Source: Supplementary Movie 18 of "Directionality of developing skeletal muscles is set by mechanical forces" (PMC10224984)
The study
The authors use live imaging, genetic perturbation, laser ablation and cell culture to ask how muscle cells acquire their orientation during development. Most of the work is on muscles of the zebrafish face, which are connected to cartilage; mouse embryos and C2C12 cells are also used.

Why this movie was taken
It films trunk muscle for comparison with the face. In the trunk, the muscle blocks are separated by myosepta, which form the somite boundaries and are not skeletal elements. One view of a living zebrafish embryo, with no perturbation mentioned. Labels in the frame: trunk myoblast; green, cell; magenta, nuclei (overlap looks white). The grey background appears to be transmitted light. White dashed lines mark myosepta; yellow arrows mark selected cells. The exact transgenes are not given in the material available. Zebrafish live imaging in this paper was generally done by light-sheet microscopy at 28.5 °C in anaesthetised, agarose-embedded embryos. The printed clock runs from 21 to 38 hours post fertilisation (hpf). The frame interval and the scale bar length are not known.

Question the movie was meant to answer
How do the shape, orientation and position of trunk myoblasts relative to the myosepta change over time, if at all?

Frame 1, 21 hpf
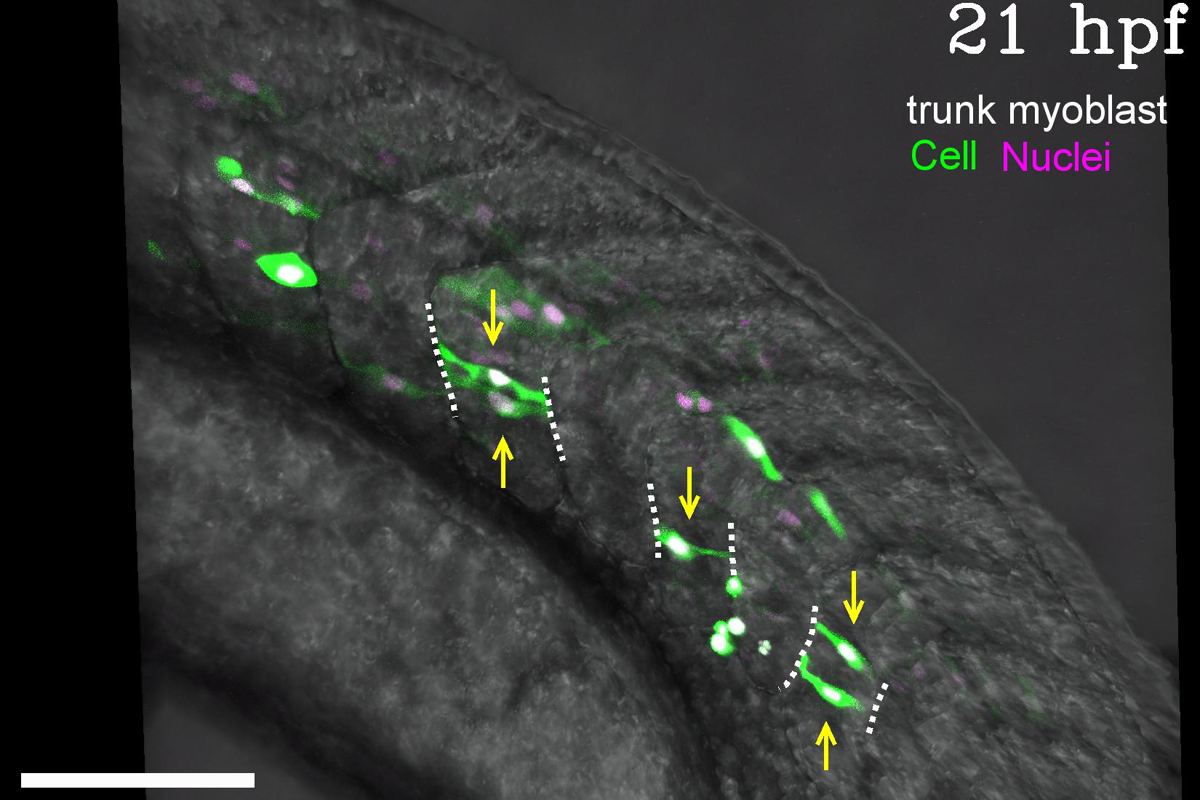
Trunk myoblasts form the body muscle inside somites, blocks bounded by myosepta, which are matrix-rich sheets rather than cartilage. In zebrafish generally, myoblasts lengthen along the head-tail axis until their ends meet these boundaries and anchor through integrin and dystroglycan complexes. Fast-muscle precursors also fuse into multinucleate fibres, while slow fibres stay mononucleate. Force can then pass from segment to segment. The movie asks whether trunk cells must turn or shift to find this arrangement, or hold it from the start, as a comparison with facial muscles attached to cartilage.

At 21 hpf the marked cells are already polarised: each is drawn out roughly across its segment, from one myoseptum toward the other. Sparse labelling lets single cells be followed, and each marked cell appears to hold one nucleus, so fusion is not evident. Elongation looks uneven. One pair together nearly bridges its segment; a lone cell keeps its body beside one myoseptum and sends a thin process to the other; another pair touches one boundary but seems to stop short of the opposite one, though a faint tip could be missed. The bright round bodies nearby are probably dying cells or debris. Whether the tips are firmly anchored cannot be told yet.

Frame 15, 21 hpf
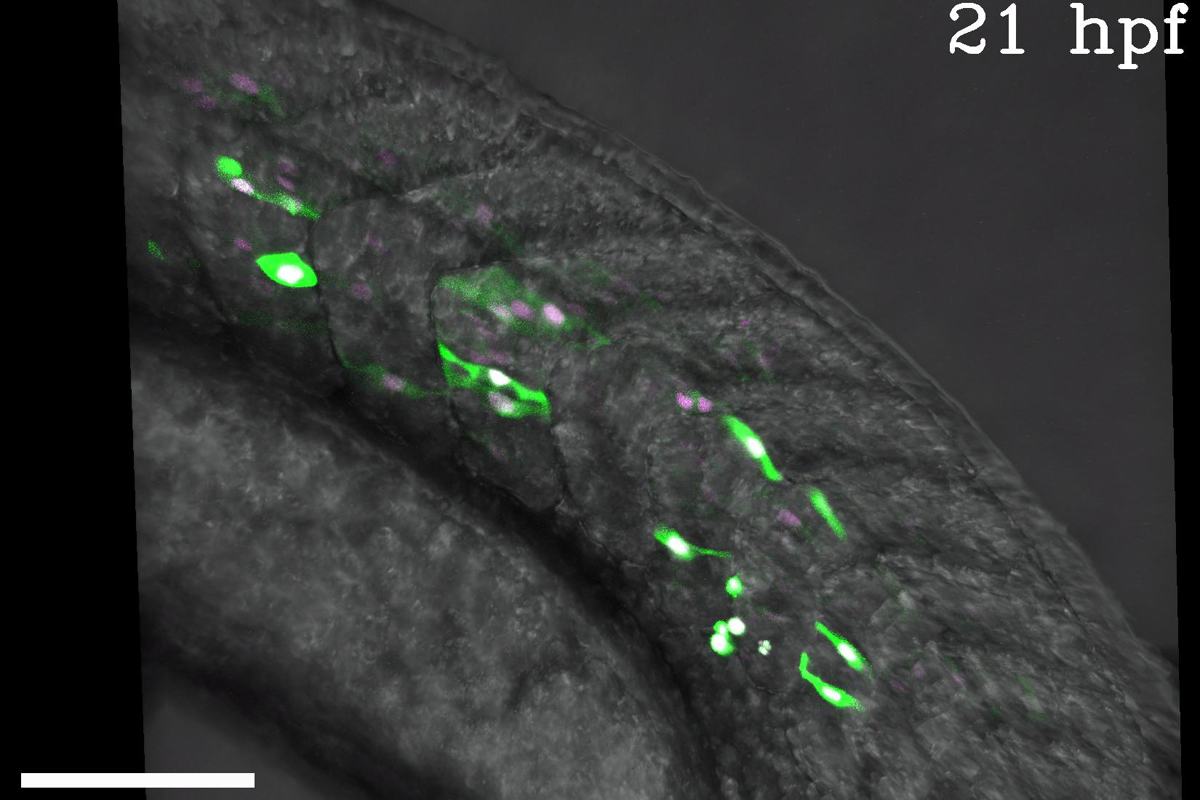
The trunk myoblasts have not visibly changed: every cell keeps the same shape, tilt and contacts, and the clock still reads 21 hpf. This is probably the same time point with the annotations removed, so it says nothing yet about how stable the alignment is.

The unmarked view does let the tissue's own boundaries be read. In the segment with the nearly bridging pair, transmitted light shows the myoseptum as a thin dark seam, and the cells' broadened ends lie against it. This supports contact with the boundary, though not firm anchorage. Two segments toward the head, an unmarked cell is still short and plump, with one tip at a myoseptum and its other end well inside the block. Neighbouring myoblasts therefore differ in how far they have elongated. Such a cell may be an earlier stage that will lengthen from one attached end, or a different cell type; later frames can test this.

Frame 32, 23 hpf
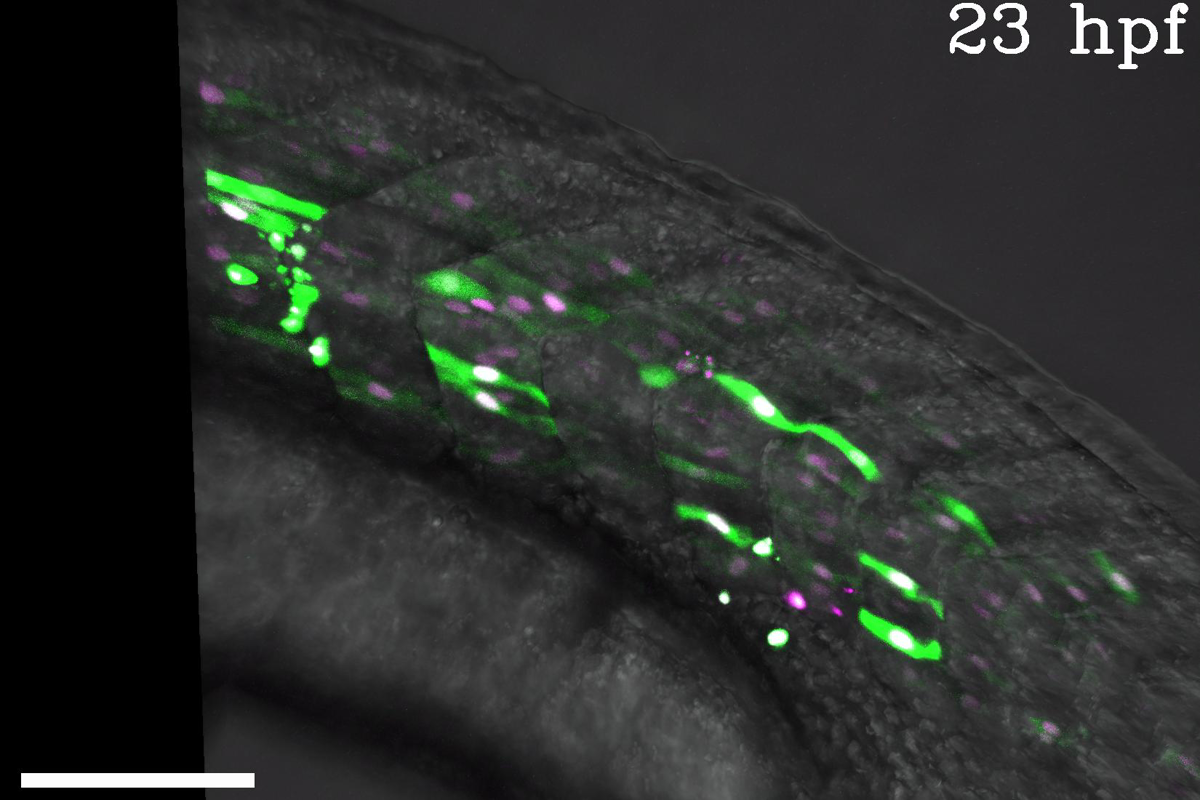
The trunk myoblasts are lengthening in place while the tail uncurls. Posterior cells tilt with their segments; the marked anterior pair hardly changes its tilt although the labelled tissue as a whole swings by roughly 9°, so these ventral cells become slightly more oblique to the trunk. The lone cell's thin process has thickened and its nucleus lies nearer mid-cell, although a bright body hides its tip. The pair that stopped short now reaches both boundaries; its lower cell loses a hooked front end and becomes blunt. Two cells in adjacent segments, previously separated by a gap, meet end to end at the myoseptum. In other zebrafish fast muscle, cells lengthen by extending protrusions and then filling them until both ends reach the boundary (PMC2543113), which fits the lone cell.

The plump cell did not lengthen: it began to bleb at 21 hpf and broke into beads along the myoseptum, probably by dying. A better candidate has appeared in the segment behind the anterior pair. It starts as a faint oblique streak at 22 hpf, brightens, and is now a short, rounded body beside the posterior myoseptum with only a fine thread forward. Its long axis varies from frame to frame, so it does not yet look stably aligned.

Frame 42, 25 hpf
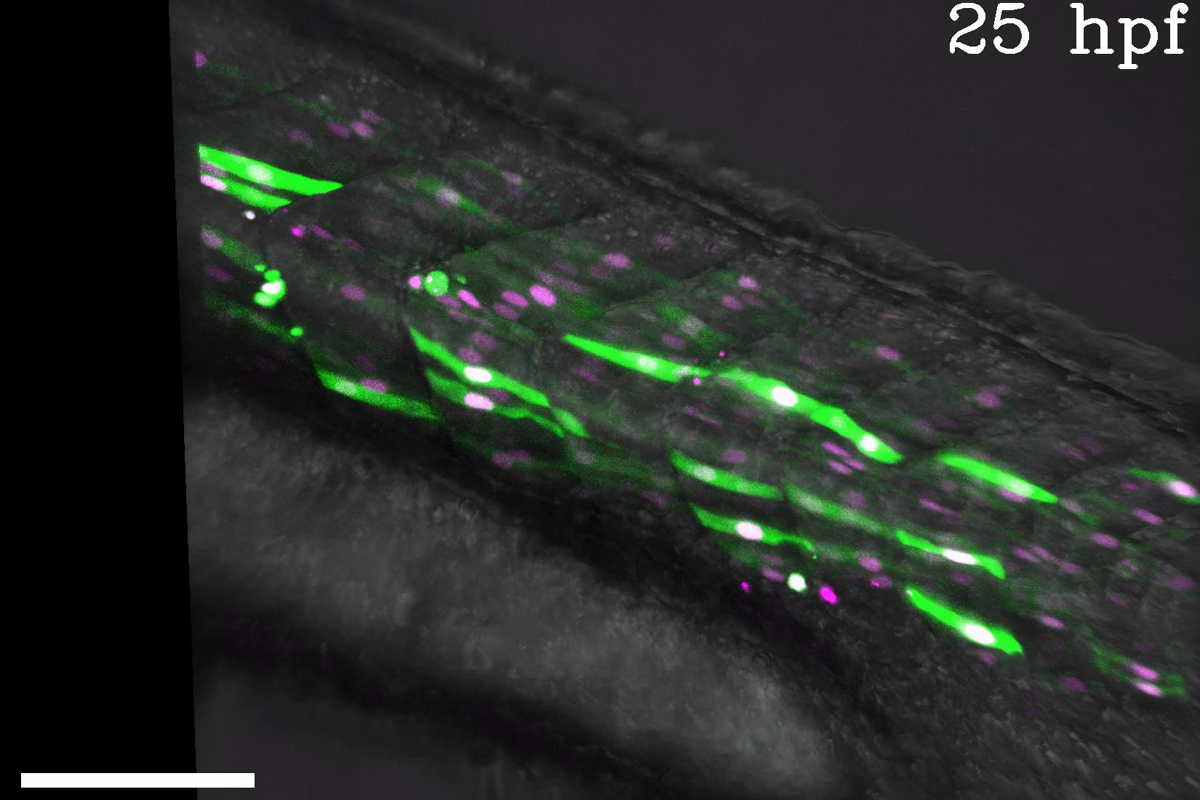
A short trunk myoblast has now become polarised within its segment. The rounded cell beside the posterior myoseptum turned into a long spindle, from under twice to about five times as long as wide, between two consecutive images roughly 15 minutes apart. It lined up with its neighbours, and its front end then extended further. Its cell signal rose smoothly before, during and after this change, which favours real elongation from a boundary-attached cell over a hidden part suddenly entering view, though some out-of-plane movement remains possible. In other zebrafish fast muscle, single round myoblasts likewise elongate across the block before fusing (PMC2543113).

Already elongated cells hold their head-to-tail alignment. The blunt lower cell of the posterior pair becomes a longer, straight spindle, and the cell in the segment behind lengthens. More cells line up end to end across myosepta, as expected of fibres that must pass force between segments. The lone cell's process, freed of the bright body, is clearly thicker than at 21 hpf but still slender and wavy.

From 24 hpf another short cell brightens against the myoseptum behind the marked anterior pair and starts to lengthen from that end. Dorsally in the pair's own segment, a plump cell rounds into a speckled body, probably dying. Much of the beaded debris has gone, cleared or moved out of view.

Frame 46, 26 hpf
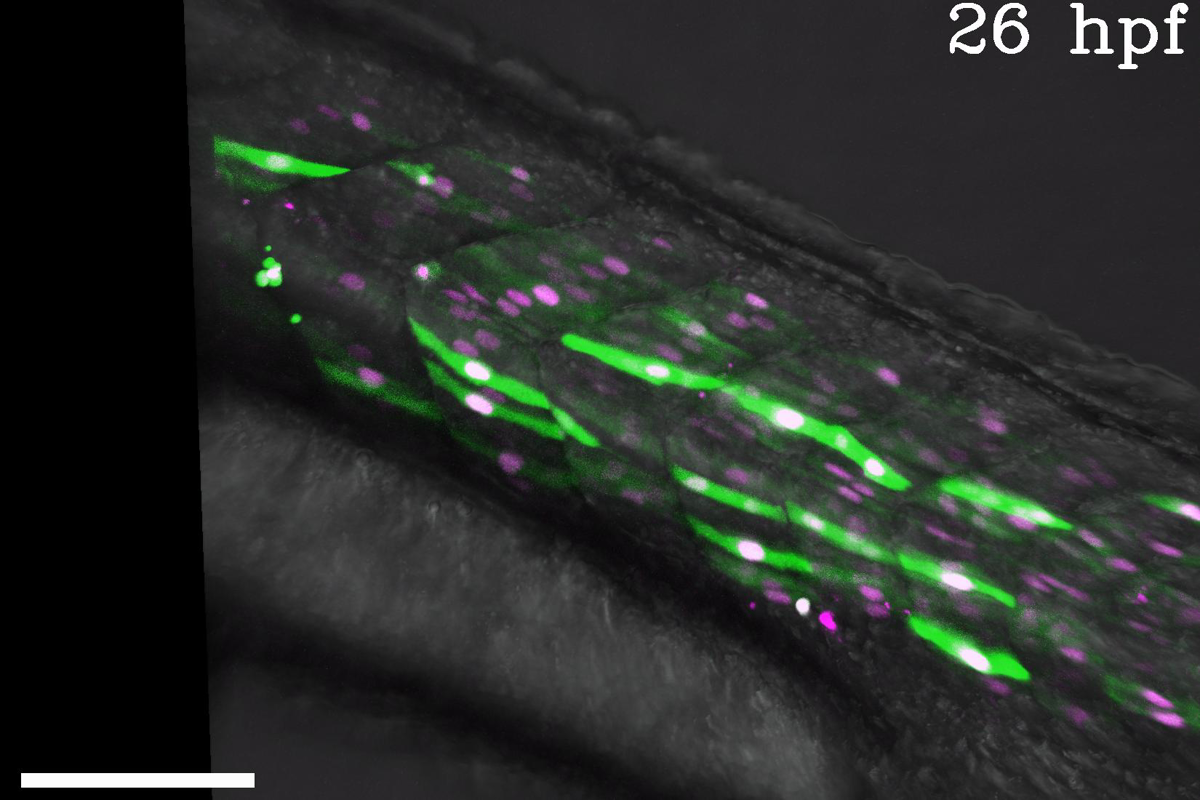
The myoblasts are now filling out and bracing their ends against the myosepta. The lone cell shows this best: its wavy process stays slender through most of the interval, then broadens late to well over its former width and ends blunt and straighter at the boundary. In a more anterior segment, the lower cell of a pair also loses its wavy end and lies straight. Spreading adhesion at the tip, with cytoplasm moving into it or tension taking up slack, probably explains both, though the cells' contents and forces are not visible.

Neighbouring ends abut more closely across segments, yet a thin dark seam persists between two of them, suggesting the myoseptum still separates the cells. The kinked dorsal strand is the pair of cells in adjacent segments that met end to end by 23 hpf. Inside its rear cell a second, dim nucleus lies between the bright nuclei of the two cells; it was barely detectable at 24 hpf and is gaining the nuclear marker. A ventral fibre in a middle segment also acquires a dim second nucleus. Fusion, followed by import of the reporter into the new nucleus, would explain both, but an overlapping cell switching on its own reporter could look alike.

The speckled, rounded body shrinks to a nuclear-marked remnant, supporting cell death and clearance. Several anterior cells dim, probably by leaving the focal plane.

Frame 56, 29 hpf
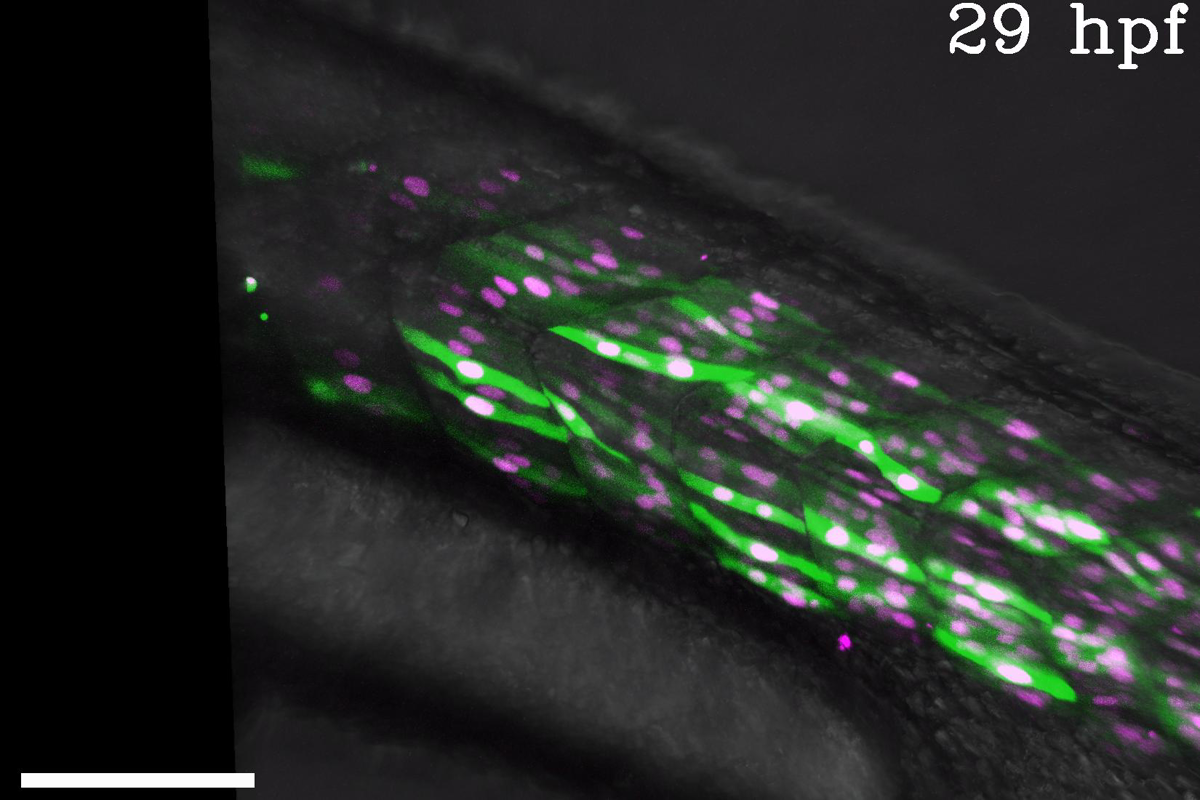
The trunk blocks are filling with reporter-bearing nuclei and spindle-shaped myoblasts, all sharing the existing head-to-tail alignment. The rise is progressive: in the middle and posterior segments the number of clear nuclei more than doubles from 26 to 29 hpf, and individual nuclei that were already faintly visible become about twice as bright over the same time. Accumulating reporter in differentiating cells therefore probably explains much of it. A modest common step around 29 hpf, fading anterior cells and a blurred fin-fold outline suggest that the imaged plane also shifts.

The second nuclei in the rear cell of the kinked strand and in the middle ventral fibre keep brightening and match their companions by about 28 hpf, then stay alike. Two nuclei converging on one brightness inside one outline fit fast-muscle fusion, with the newcomer importing the fibre's nuclear reporter. Overlapping cells remain possible, as no membrane between partners is seen to disappear. Nearby, the most ventral bright cell still shows one prominent nucleus and lies straight between boundaries by 27 hpf.

The short cell behind the marked anterior pair has lengthened from its anterior myoseptum, but its fine tail still seems to end short of the next one. The rounded remnant fades away, consistent with clearance. No cell visibly crosses a myoseptum.

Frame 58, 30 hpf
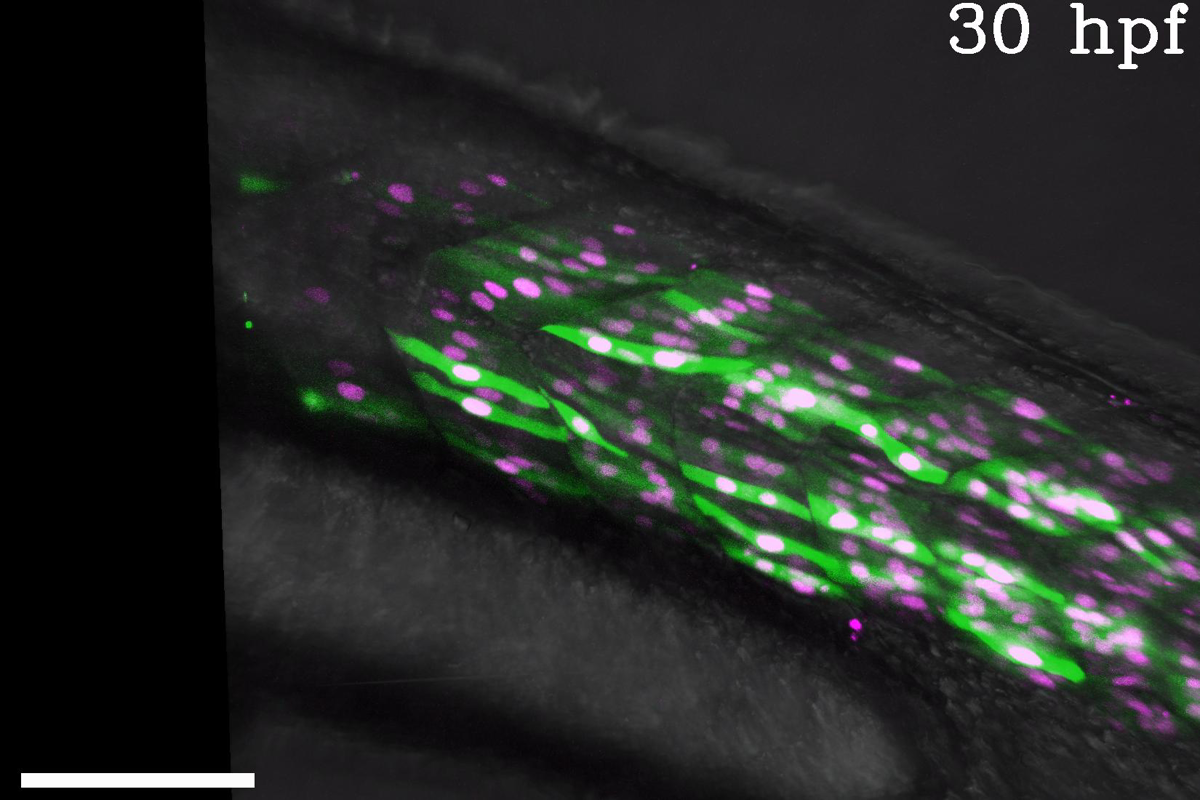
The trunk myoblasts are holding their arrangement: over this short interval each marked cell keeps its span from myoseptum to myoseptum, and no marked end visibly detaches or crosses. The axis straightens by about two degrees, and fibres tilt by a similar amount, so the cells seem carried by their segments rather than turning within them. This fits ends held at the boundaries, though passive packing would look similar.

Nuclei in the multinucleate-looking strands, including the two in the rear cell of the kinked strand, keep nearly the same number and spacing. That is compatible with shared fibres, but overlapping neighbours moving together would do the same. The most ventral bright cell still shows one prominent nucleus.

Few new nuclei appear, but those already visible in the middle and posterior segments go on brightening by several percent per image, a little more slowly than before. This continued rise is what ongoing reporter accumulation would give, and it makes a focal shift alone a poor explanation for the filling of these blocks. Fusion remains unproven.

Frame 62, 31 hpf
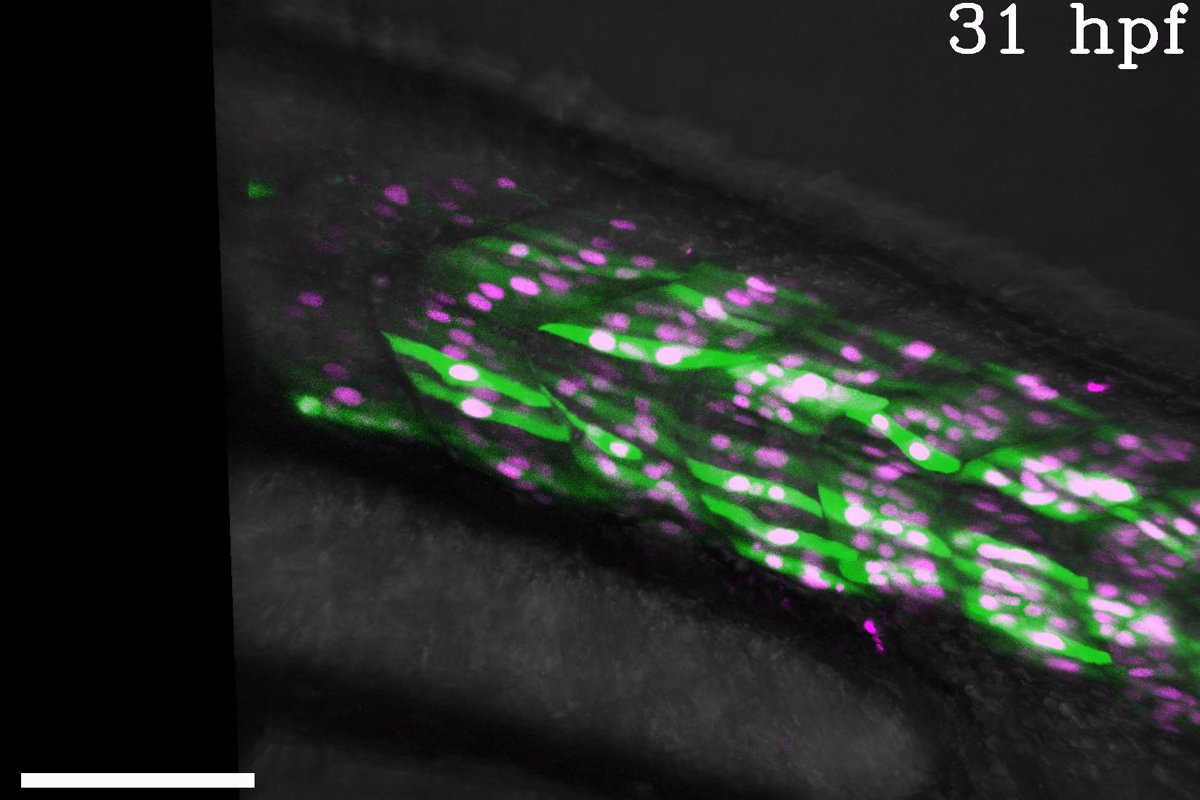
Most myoblasts keep their head-to-tail alignment and their spans, but one cell is shifting its position along its segment. The slender cell behind the marked anterior pair, which seemed to end short of its rear myoseptum, moves its whole body tailward over the hour: at 29 hpf its bulk and nucleus lay near the front boundary with a thin tail behind, whereas now they form a blunt bulge farther back, joined to the front myoseptum by a thin thread. Neighbouring nuclei barely move. Nuclear transport along microtubules, known from other muscle, would not by itself move the cell's bulk; flow of cytoplasm, or contraction toward the rear after weak anchorage, is more likely, though neither is shown.

In the kinked strand the front cell ends in a blunt edge overlapping the rear one, which keeps its two nuclei in one outline. The strand is thus at least two cells from adjacent segments, while the rear cell may itself be multinucleate.

Posteriorly, an upper strand gains a squarer end where it meets the next segment, consistent with spreading against the myoseptum. The most ventral bright cell's nucleus looks flatter, perhaps as the cell narrows, or partly from a focal shift.

